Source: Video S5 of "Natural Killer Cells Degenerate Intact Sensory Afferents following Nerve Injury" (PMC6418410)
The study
The authors injure peripheral nerves of adult mice and ask whether NK cells, a type of cytotoxic immune cell, interact with the injured sensory neurons, using co-cultures, nerve tissue, live imaging and behavioural tests.

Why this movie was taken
It is part of the description of NK cells in the nerve after injury. A living, anaesthetised male NKp46-YFP mouse was filmed by two-photon microscopy 3 days after sciatic nerve crush, 1-2 mm distal to the crush. Green is YFP, made by NKp46+ cells (NK cells and some related innate lymphoid cells). Magenta is most likely Texas Red-dextran, injected into the blood to show vessels; the frames do not label it. Three stacked panels show the same field: magenta alone, green alone, merge. The printed clock runs from 0 to 20 s over about 154 frames; the methods give only 30 s stacks, so the exact acquisition mode is unsure. Scale bar 20 µm.

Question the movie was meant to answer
Where are the YFP-positive cells relative to the blood vessel in the injured nerve, and do they move, and if so how?

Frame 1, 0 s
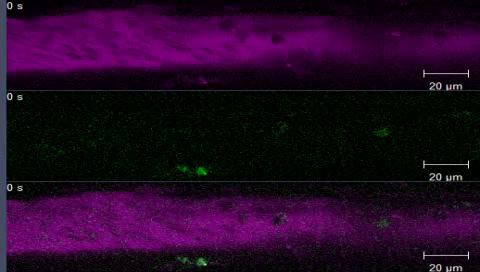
A small vessel, about 25 µm wide and so probably a venule, carries blood through the injured sciatic nerve, just distal to a crush made three days earlier. In this stretch of nerve, severed axons are expected to be degenerating while the inflamed endothelium recruits leukocytes. Recruitment generally runs from capture and rolling, through selectin bonds, to integrin-mediated arrest, crawling and passage through the wall. NKp46+ cells, mostly NK cells, could use this route to reach damaged axons; the movie tests where they sit and whether they move.

The vessel is perfused: the presumed dextran fills its plasma, and slanted dark streaks are probably red cells that exclude dye and are smeared by flow during scanning. The dye stays largely within a sharp border, so no gross leak is evident here. Two bright YFP+ bodies, either neighbouring cells or parts of one, lie a few micrometres outside that border, apparently already in the tissue. A weak magenta spot overlaps them, perhaps ingested dye or autofluorescence. Inside the lumen, a rounded dye-free gap about 5 µm across coincides with faint YFP, as expected for a leukocyte displacing plasma, possibly held at the wall. Another YFP+ cell lies farther along, where the vessel is dim and probably leaves the focal plane, so its side of the wall is uncertain. One frame cannot distinguish arrest from crawling.

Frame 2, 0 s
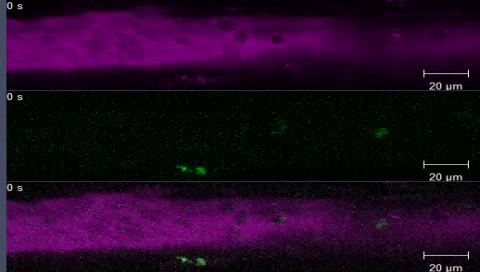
Blood keeps flowing while a few cells hold their place against it. The red-cell streaks have rearranged completely in under a second, yet the rounded dye-free gap with faint YFP stays within about a micrometre of where it was. A free cell in a venule this size would normally be swept many micrometres downstream in that time, so this one is probably tethered to endothelium above or below the focal plane. That favours adhesion, probably through integrins binding ICAM-1 or VCAM-1, though very slow rolling remains possible and crawling, typically micrometres per minute, would not show yet.

Two more rounded gaps nearby, faint before and clearer now, also persist without convincing YFP. They are probably other adherent leukocytes, such as neutrophils or monocytes, suggesting that the inflamed wall is not capturing NKp46+ cells alone.

The YFP+ bodies outside the vessel and the cell in the dim stretch show no displacement beyond frame-to-frame flicker.

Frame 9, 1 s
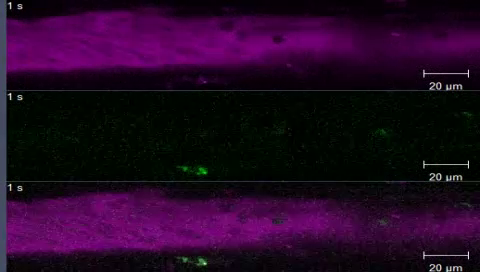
The adherent cells keep their grip for another second while blood streams past them. Red-cell streaks rearrange between successive frames, but the dye-free gap with faint YFP stays within about a micrometre of its place. Holding still through so many passages of red cells strengthens the case for firm arrest over rolling, since rolling leukocytes usually cover several micrometres or more per second. Crawling remains too slow to judge.

One of the two YFP-negative gaps fades at the end, as YFP dims in the luminal cell and in the cell in the dim stretch. Such simultaneous changes more likely reflect a small focal shift, perhaps from breathing or pulse, than detachment.

That shift probably also makes clearer a faint YFP+ patch farther along, near the vessel edge, which was barely detectable before; it may be another NKp46+ cell at the wall, but its side is unresolved. The YFP+ bodies outside the vessel stay put.

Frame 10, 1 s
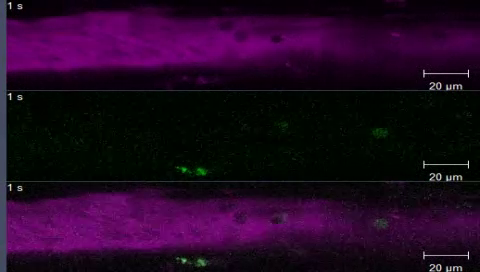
The leukocytes at the wall are still holding on, and the return of the faded YFP-negative gap at its earlier position argues that its cell never detached. YFP brightens again in the luminal cell and in the cell in the dim stretch, while the farther patch at the vessel edge fades. Opposite changes like these fit a small focal oscillation across cells at different depths, probably driven by breathing or pulse.

The luminal cell's dye-free gap has shifted by less than a micrometre as red-cell streaks continue to rearrange, so firm adhesion remains the best reading. Its YFP, however, is centred about 2-3 µm to one side of the gap, toward the dim stretch, so "coincides" was too strong earlier: they overlap only partly. The gap may mark one part of an NKp46+ cell, or a YFP-negative leukocyte beside one; motion between channel scans could also offset them.

The YFP+ bodies outside the vessel show no migration.

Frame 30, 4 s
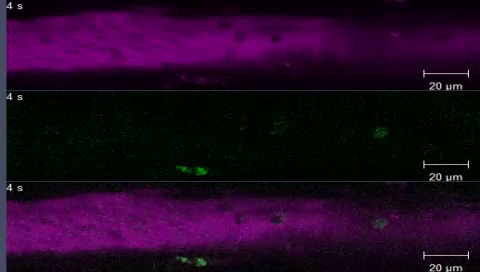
The leukocytes at the venule wall are still firmly held while blood streams by. Over about four seconds of movie, the luminal cell's dye-free gap has moved less than a micrometre, an average below roughly 0.25 µm/s. That argues against ordinary rolling, but crawling at 5-10 µm/min would also fit within this limit. The two neighbouring gaps keep their places too, and a fainter one near the vessel edge, beyond the YFP+ cell in the dim stretch, seems to persist, so adhesion probably extends along this segment.

One neighbour may not be YFP-negative after all. Averaged over these seconds, the gap nearer the luminal cell carries a small, faint spot in the YFP channel on its downstream side, about 40% as bright as the luminal cell's, where bare lumen shows almost none. It could be a weakly expressing or poorly focused NKp46+ cell, or an autofluorescent myeloid cell. The other neighbour stays dark.

Two more rounded shadows stand out in the brightly perfused stretch at the end. One lies about 100 µm from the luminal cell, where a weak gap has recurred since the start, so it is probably another held leukocyte coming into better focus. The other is new and could be a passing blood cell.

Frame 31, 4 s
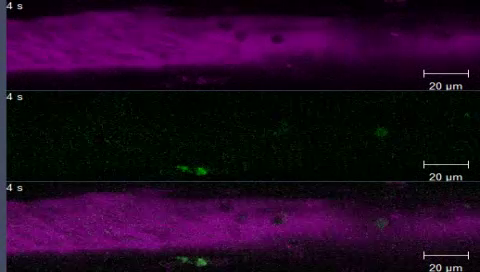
The venule wall still holds its leukocytes. Of the two rounded shadows that stood out in the brightly perfused stretch, the one in the place that has been dim since the start only weakens, as expected for a held cell partly hidden by passing red cells or slightly out of focus. The other has gone from its place, so it was probably a passing blood cell or one that touched the wall too briefly to be captured; the frames cannot separate these.

The luminal cell's dye-free gap, its two neighbours, the YFP+ cell in the dim stretch and one of the YFP+ bodies outside the vessel all shift the same way by about 0.1-0.3 µm. Such a shared displacement fits movement of the nerve, probably from breathing or pulse, rather than each cell crawling.

Luminal YFP again lies mainly beside the gap, toward the dim stretch, so the closer overlap noted last time did not last. The recurring offset keeps open both an NKp46+ cell only partly marked by the gap and two touching cells. The faint YFP+ patch farther along reappears, supporting a real, depth-sensitive signal there. The YFP+ bodies outside the vessel show no migration.

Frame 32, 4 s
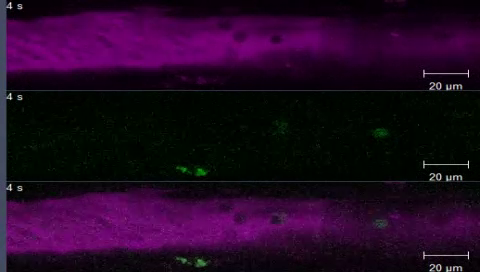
The leukocytes keep their hold on the venule wall, with no new capture, release or migration over this fraction of a second. Red-cell streaks have rearranged again in the brightly perfused stretch, so flow continues past them, while the luminal cell's dye-free gap and its two neighbours stay within about half a micrometre of their places. One neighbouring gap is darker, which probably reflects a better-focused cell.

The YFP+ cell in the dim stretch looks brighter and slightly elongated along the vessel, but its centre moves only a fraction of a micrometre. Leukocytes do flatten and polarise before crawling, but usually over tens of seconds, so a slightly different optical section or tissue motion during the scan explains this better. The vessel beside it dims and the faint YFP+ patch farther along disappears at the same time, which also fits a focal shift.

Luminal YFP still lies mainly beside its gap, leaving their relationship open. The YFP+ bodies outside the vessel remain in place.

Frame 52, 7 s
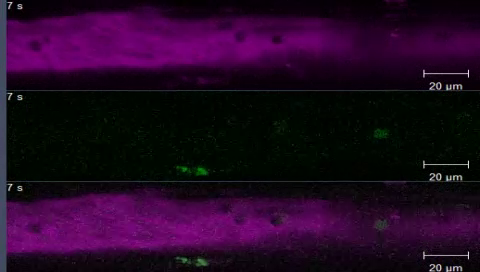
A leukocyte has probably begun rolling along the venule wall toward the arrested cells. A rounded, dye-free gap about the size of a white cell enters at the brightly perfused end of the vessel about a second before the end of the interval, then advances about 7 µm in roughly 0.8 s. At near 8-9 µm/s it matches leukocytes rolling in inflamed venules, about 7 µm/s after endotoxin against some 60 µm/s without it (PMC3919751), and is slow for free blood flow. It shows no YFP, so it is probably another leukocyte type. Its direction suggests that blood flows toward the dim stretch.

Just ahead of it, a smaller gap darkens but does not move. It lies where a weak gap has persisted since the start, so a leukocyte is probably held here too, well upstream of the arrested group, and the roller is coming alongside it.

Against the moving cell, the luminal cell's gap and its neighbours stay within about half a micrometre over some 2-3 s, strengthening firm arrest. The YFP+ cell in the dim stretch is rounder again without displacement, which argues that its earlier elongation was not polarisation. The YFP+ bodies outside the vessel stay put.

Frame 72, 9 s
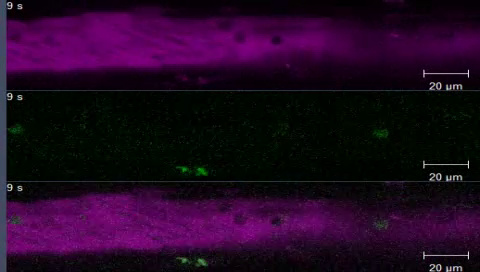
An NKp46+ cell has come into view inside the venule, probably rolling on the inflamed endothelium. At the upstream end, a roughly 5 µm YFP+ body overlaps a shadow in the dye-filled lumen, as expected for a leukocyte displacing plasma. It advances about 2 µm in roughly 0.4 s, near 5 µm/s. Its entry across the field edge makes this rough, but the pace is slow for free flow and suggests transient, probably selectin-type bonds. It is the first YFP+ cell here clearly seen to travel, and it moves toward the dim stretch, supporting the inferred flow direction.

The earlier YFP-negative roller moved the same way, about 11 µm in some 0.9 s, passing roughly a cell's width from the leukocyte held upstream without being stopped. Its gap then dims, but a faint shadow continues along the same line at a similar speed for about another 10-15 µm. It has therefore probably drifted out of focus rather than been swept away.

The upstream held cell, the luminal cell's gap, its neighbours, the YFP+ cell in the dim stretch and the YFP+ bodies outside hold position. NKp46+ cells thus include at least one moving in the vessel and others that are stationary on this timescale.

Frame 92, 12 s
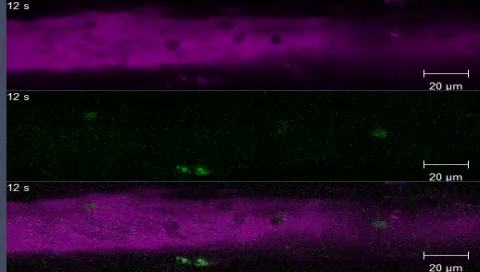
The NKp46+ cell that entered upstream moves down the venule wall in steps, as a leukocyte does when bonds with the endothelium form and break, and its pace falls overall. After its slow entry it suddenly covers about 14 µm in roughly a quarter of a second (near 50 µm/s), then rolls at 10-12 µm/s, then about 4 µm/s, and nearly pauses just before the end, when it moves on again. In all it travels about 33 µm toward the dim stretch. During the jump it swings about 4 µm toward the vessel edge as it passes the leukocyte held upstream, so it may have been deflected around that cell or lost its hold beside it. Its YFP matches a dye-free gap, placing it in the lumen. More lasting bonds, probably with early integrin engagement, would explain the slowing, though slower flow near the edge may contribute. It has not arrested.

A YFP-negative leukocyte sharpens into view farther downstream and advances about 8-9 µm in the last 0.7 s or so, near 12 µm/s. It lies where the earlier roller would be if it had kept its pace, and a very faint trace joins the two, so it is probably the same cell. A gap beside the luminal cell's appears briefly and vanishes, probably a passing blood cell. The previously arrested cells, the YFP+ cell in the dim stretch and the YFP+ bodies outside hold position.

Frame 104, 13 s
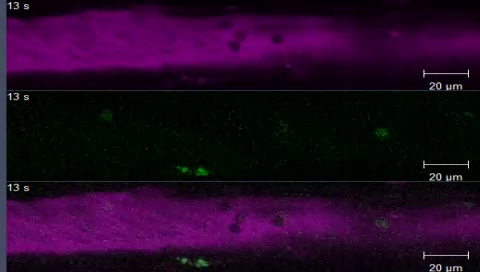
The NKp46+ cell makes one more lurch and then comes close to arrest, the step at which integrin bonds usually take over from transient selectin tethers. After its near pause it covers about 6 µm in half a second, near 12 µm/s; over roughly the last second it advances only about 1 µm, and hardly at all in the final 0.6 s. Its YFP persists while its dye-free gap fades, so it probably sits against a wall partly above or below the focal plane. Whether it is firmly arrested or only pausing needs longer observation.

The YFP-negative roller keeps going, about 27 µm toward the arrested group in 1.6 s. It too moves in steps: from about 13 µm/s it speeds past 20 µm/s, slows for a quarter of a second to about 5 µm/s, then jumps nearly 5 µm between successive scans. Such unevenness fits a cell whose bonds repeatedly form and break, though local flow could contribute. It ends beside an arrested neighbour; contact is uncertain. Flow therefore continues while the NKp46+ cell stops, so stalled blood is an unlikely cause. The cells held earlier, and those outside, stay put.

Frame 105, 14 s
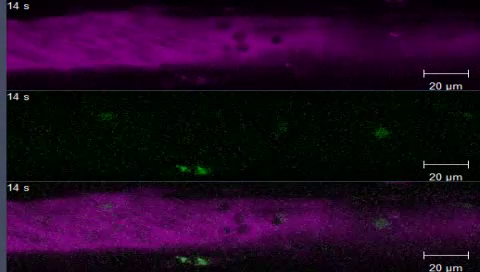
The NKp46+ cell keeps its place on the venule wall while the YFP-negative roller moves on. This step lasts only about 0.13 s, so the NKp46+ cell's lack of movement adds little by itself, but it extends a stop of about 0.7 s without net downstream movement, with red-cell streaks still rearranging around it. That is as expected if integrins are taking over from rolling tethers, though a pause remains possible. Its YFP looks flatter and longer along the vessel here; noise in a dim signal could do this as easily as early spreading.

The YFP-negative leukocyte has not slowed. Its gap lies about 4 µm downstream of its last position, near 30 µm/s, and has drawn level with or just past the arrested neighbour. Contact between the two cannot be resolved, and nothing here shows the roller being captured. A much fainter gap about 3 µm behind its old position could be another passing cell.

The cells held earlier, and those outside, stay put.

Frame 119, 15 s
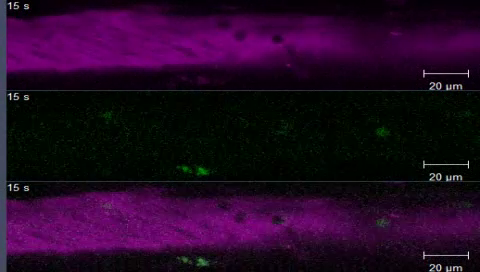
The venule wall is sorting leukocytes: the NKp46+ cell keeps its hold, while a YFP-negative one rolls past the arrested group. The NKp46+ cell's YFP stays within about 1 µm for nearly another 2 s as red-cell streaks rearrange. This lengthening stop makes firm arrest, probably through integrins, more likely than a brief pause. Its YFP varies between compact and longer shapes from scan to scan, so the flattening seen last time was probably not spreading.

The YFP-negative roller almost stops beside the arrested neighbour, gaining only 1-2 µm in about 0.4 s. It then breaks away at roughly 20 µm/s, and passes the luminal cell along the far side of the lumen. There its gap fades where the vessel leaves focus, but a dim rounded shadow carries on downstream at about 11 µm/s. The pause next to a held cell is what stepwise rolling on a sticky patch, or brief contact between leukocytes, would give; the movie cannot tell which. It is not captured.

The luminal cell's gap, its two neighbours, the YFP+ cell in the dim stretch and the YFP+ bodies outside the vessel hold position.

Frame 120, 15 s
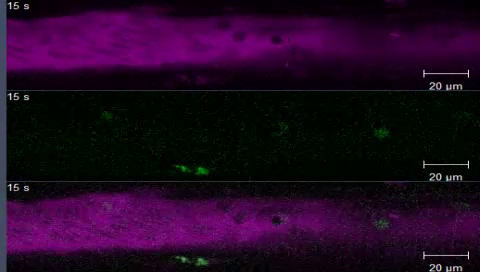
The NKp46+ cell keeps its hold on the venule wall, with no sign of renewed rolling or release. Its YFP stays within about half a micrometre over this fraction of a second, while red-cell streaks rearrange around it, so blood is still pulling on a cell that does not yield. This adds modestly to the case for firm, probably integrin-mediated arrest; crawling would be too slow to see here.

The YFP-negative roller that passed the luminal cell is still moving downstream, as a dim shadow near the edge of the focused part of the vessel. The luminal cell's gap, its neighbours and the YFP+ cell in the dim stretch shift by only about half a micrometre or less, too little to separate from tissue motion. Luminal YFP still lies mainly downstream of its gap, and the YFP+ bodies outside the vessel show no migration.

The faint, rounded shadow upstream of the newly stopped cell lies where a gap has recurred since the movie began. It is therefore probably the leukocyte held there throughout, not a new arrival, and it shows no clear YFP.

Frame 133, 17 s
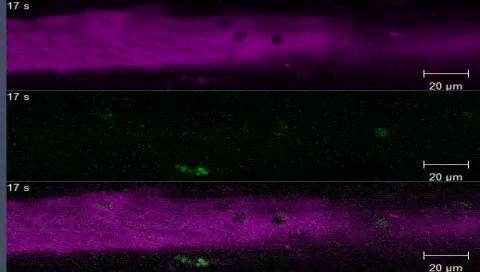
The NKp46+ cell that rolled in is still held on the venule wall after nearly two more seconds, bringing its stop to about 4 s. Its YFP wanders by no more than about 1 µm, with no net downstream drift, while red-cell streaks keep rearranging beside it. This further favours firm, probably integrin-mediated arrest over a pause between rolling steps. Crawling at 5-10 µm/min would add only about 0.2-0.3 µm here, so it remains untested in this interval.

A small dye-free gap again appears within its YFP at times, including at the end, supporting a position inside the lumen. Its YFP dims at the end, as does that of the YFP+ cell in the dim stretch, which fits a shared focal shift better than detachment.

The YFP-negative roller makes the opposite choice: its dim shadow travels on at about 12 µm/s into the dim stretch, where it is lost. The held leukocyte upstream shows only weakly at the end, as its gap has done repeatedly when red-cell streaks or focus change, so this is no sign of release. The other arrested cells and the YFP+ bodies outside the vessel hold position.

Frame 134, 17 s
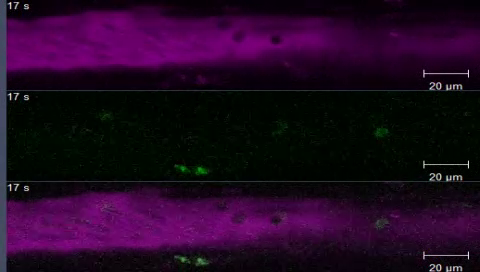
The venule wall still holds its leukocytes, with no new capture, release or migration over this fraction of a second. The NKp46+ cell that rolled in stays within about half a micrometre, and its YFP is no dimmer than before. Its earlier dimming therefore did not mark the start of detachment. Blood streaks upstream of it and beside it have rearranged, so the cell still resists flow, consistent with integrin-mediated arrest.

The luminal cell's gap and its two neighbours shift by only about half a micrometre or less, within tissue motion. Luminal YFP remains mainly just downstream of its gap, so whether both belong to one cell is still open. The YFP+ cell in the dim stretch keeps its place.

The YFP+ bodies outside the vessel separate more clearly without migrating, while the faint patch farther along disappears. A small focal shift explains both better than cell movement, and two cells or two lobes of one remain possible.

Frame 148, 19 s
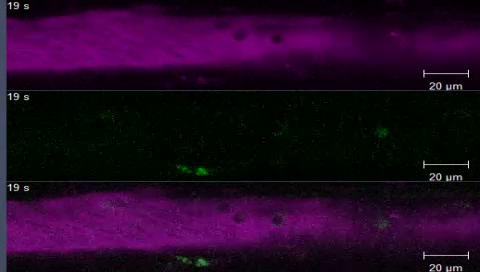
The NKp46+ cell that rolled in remains held on the venule wall, extending its stop to about 6 s. Its YFP stays within roughly 1 µm, without downstream drift, as red-cell streaks rearrange beside it. It had gone from tens of micrometres per second, through smaller steps, to no net rolling that can be measured here, so firm arrest, probably through integrins, is now the best reading, though the movie cannot exclude later release.

Its YFP fades at the end, but so does YFP in the luminal cell and in the cell in the dim stretch, while the faint patch farther along reappears. The dye-free gaps near the luminal cell also shift together by a fraction of a micrometre, so tissue motion with a small focal shift explains this better than detachment. A weak shadow just downstream of the arrested cell appears only at the end and cannot be assigned.

The YFP+ bodies outside the vessel still show no migration. Crawling or wall crossing over minutes remains untested.

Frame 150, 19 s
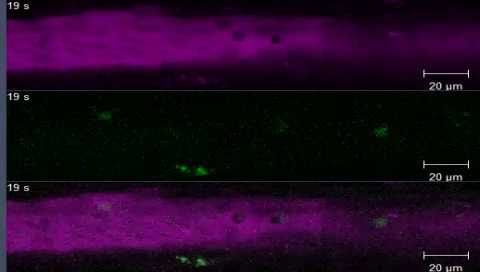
The NKp46+ cell that rolled in still holds the venule wall, and its recovery supports the earlier view that its fading reflected focus rather than detachment. Its YFP brightens again into a compact body within about 1 µm of its earlier place. The small apparent displacement is upstream, opposite to rolling, and the cell in the dim stretch, the neighbouring gaps and the YFP+ bodies outside the vessel shift about half a micrometre the same way. Nerve motion, plus uncertainty in centring a dim signal, explains this better than crawling.

The weak shadow just downstream of the cell has gone, so it was probably a passing blood cell or a brief optical effect, not a newly captured leukocyte. Red-cell streaks rearrange again, showing that the cell's hold, probably through integrins, persists under flow.

Luminal YFP stays faint and mainly downstream of its gap, so that relationship remains open. Nothing outside the vessel migrates.

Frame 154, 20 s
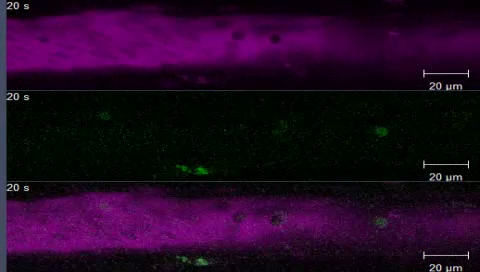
The NKp46+ cell that rolled in has not resumed rolling as the movie ends, about 7 s into its stop. Its YFP comes down from an unusually bright moment to its usual level and stays within about half a micrometre, while red-cell streaks rearrange around it. Since it stopped, its small upstream drift has matched that of the surrounding tissue, which leaves room for no more than about 2-3 µm/min of its own. Monocytes patrolling small vessels crawl at about 9-19 µm/min (PMC5742122), so this cell is not yet crawling at that pace. Firm, probably integrin-mediated arrest remains the best reading.

A compact dye-free gap without convincing YFP darkens about 26 µm upstream. It lies where a weaker gap has recurred since the movie began, so the leukocyte held there throughout has probably come into sharper focus; it is not a new arrival.

Over 20 s, then, one NKp46+ cell rolled in steps and stopped inside the vessel, a YFP-negative leukocyte rolled through without being captured, and other cells stayed held. The bodies with YFP-channel signal outside did not migrate. No wall crossing was seen.

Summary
Three days after crush, the venule in the injured nerve behaves like inflamed endothelium, holding some leukocytes while blood streams past. From 0 to 20 s, a dye-free gap with faint, partly offset YFP, two neighbouring gaps and another about 100 µm upstream keep their places as red-cell streaks rearrange, indicating adherent cells. From about 6 s a YFP-negative leukocyte rolls in upstream; one cell, briefly lost from focus, probably travels the whole visible stretch at about 13 µm/s on average, pausing beside the arrested group near 14 s and leaving by about 17 s. Just before 9 s an NKp46+ cell enters upstream at about 5 µm/s. It jumps about 14 µm at near 50 µm/s as it passes the upstream held cell, slows to about 4 µm/s, nearly pauses, lurches again near 12 s, and stops at about 13 s, staying within about 1 µm until 20 s. Selectin tethers giving way to integrin bonds probably explain this, though neither molecule is imaged. Bodies with YFP-channel signal outside the vessel do not migrate. Recruitment is therefore seen from probable rolling to arrest; wall crossing is not.

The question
The movie answers partly. One NKp46+ cell is clearly inside the lumen, where its YFP matches a dye-free gap (9-12 s). It is the only YFP+ cell clearly seen to travel: it moves downstream in uneven steps and stops. The faint luminal YFP and the cell in the dim stretch stay put, but the latter's side of the wall is unresolved. One or two bright bodies lie a few micrometres outside the dye border in all frames; they may be NKp46+ cells already in the tissue, but both also give magenta signal, so their identity is less sure. The NKp46+ cell's arrest is followed for only about 7 s. In that time it does not crawl faster than about 2-3 µm/min; later crawling, release or extravasation cannot be judged.

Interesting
1. Leukocytes without clear YFP adhere or roll in the same segment as NKp46+ cells. Most immune cells entering injured nerve are blood-borne neutrophils, monocytes and macrophages (PMC9829412), so these may share, or even prepare, an adhesive site. One neighbour of the luminal cell has a faint, steady YFP-channel spot, so it may be a dim NKp46+ cell or autofluorescent. Adhesion is likely; identity and cooperation are guesses. Label Ly6G and Ly6C, map ICAM-1 and VCAM-1, then deplete each population.

2. The NKp46+ cell goes from a jump near 50 µm/s to a stop within about 3.5 s, but in steps, not by smooth braking. It swings toward the vessel edge as it passes a held leukocyte, so contact between cells may have shaped its path. Local chemokine could then be activating its integrins; on neutrophils, integrins near engaged P-selectin ligand can switch on in under a second (PMC9692129). I am confident of the steps, based on one cell, but not of their cause. Block selectins, LFA-1, VLA-4 or chemokine receptors while tracking many cells and measuring flow.

3. Magenta signal overlaps both bright bodies outside the vessel throughout, whereas the YFP+ cell in the dim stretch, similarly bright to the dimmer body, has none. Spill-over of YFP is therefore unlikely. They could be NKp46+ cells or macrophages holding leaked dextran, or autofluorescent phagocytes that contain no YFP. Confidence in the overlap is high, in its cause low. Image before dye injection and in YFP-negative littermates, use spectral z-stacks, and co-stain for macrophages.

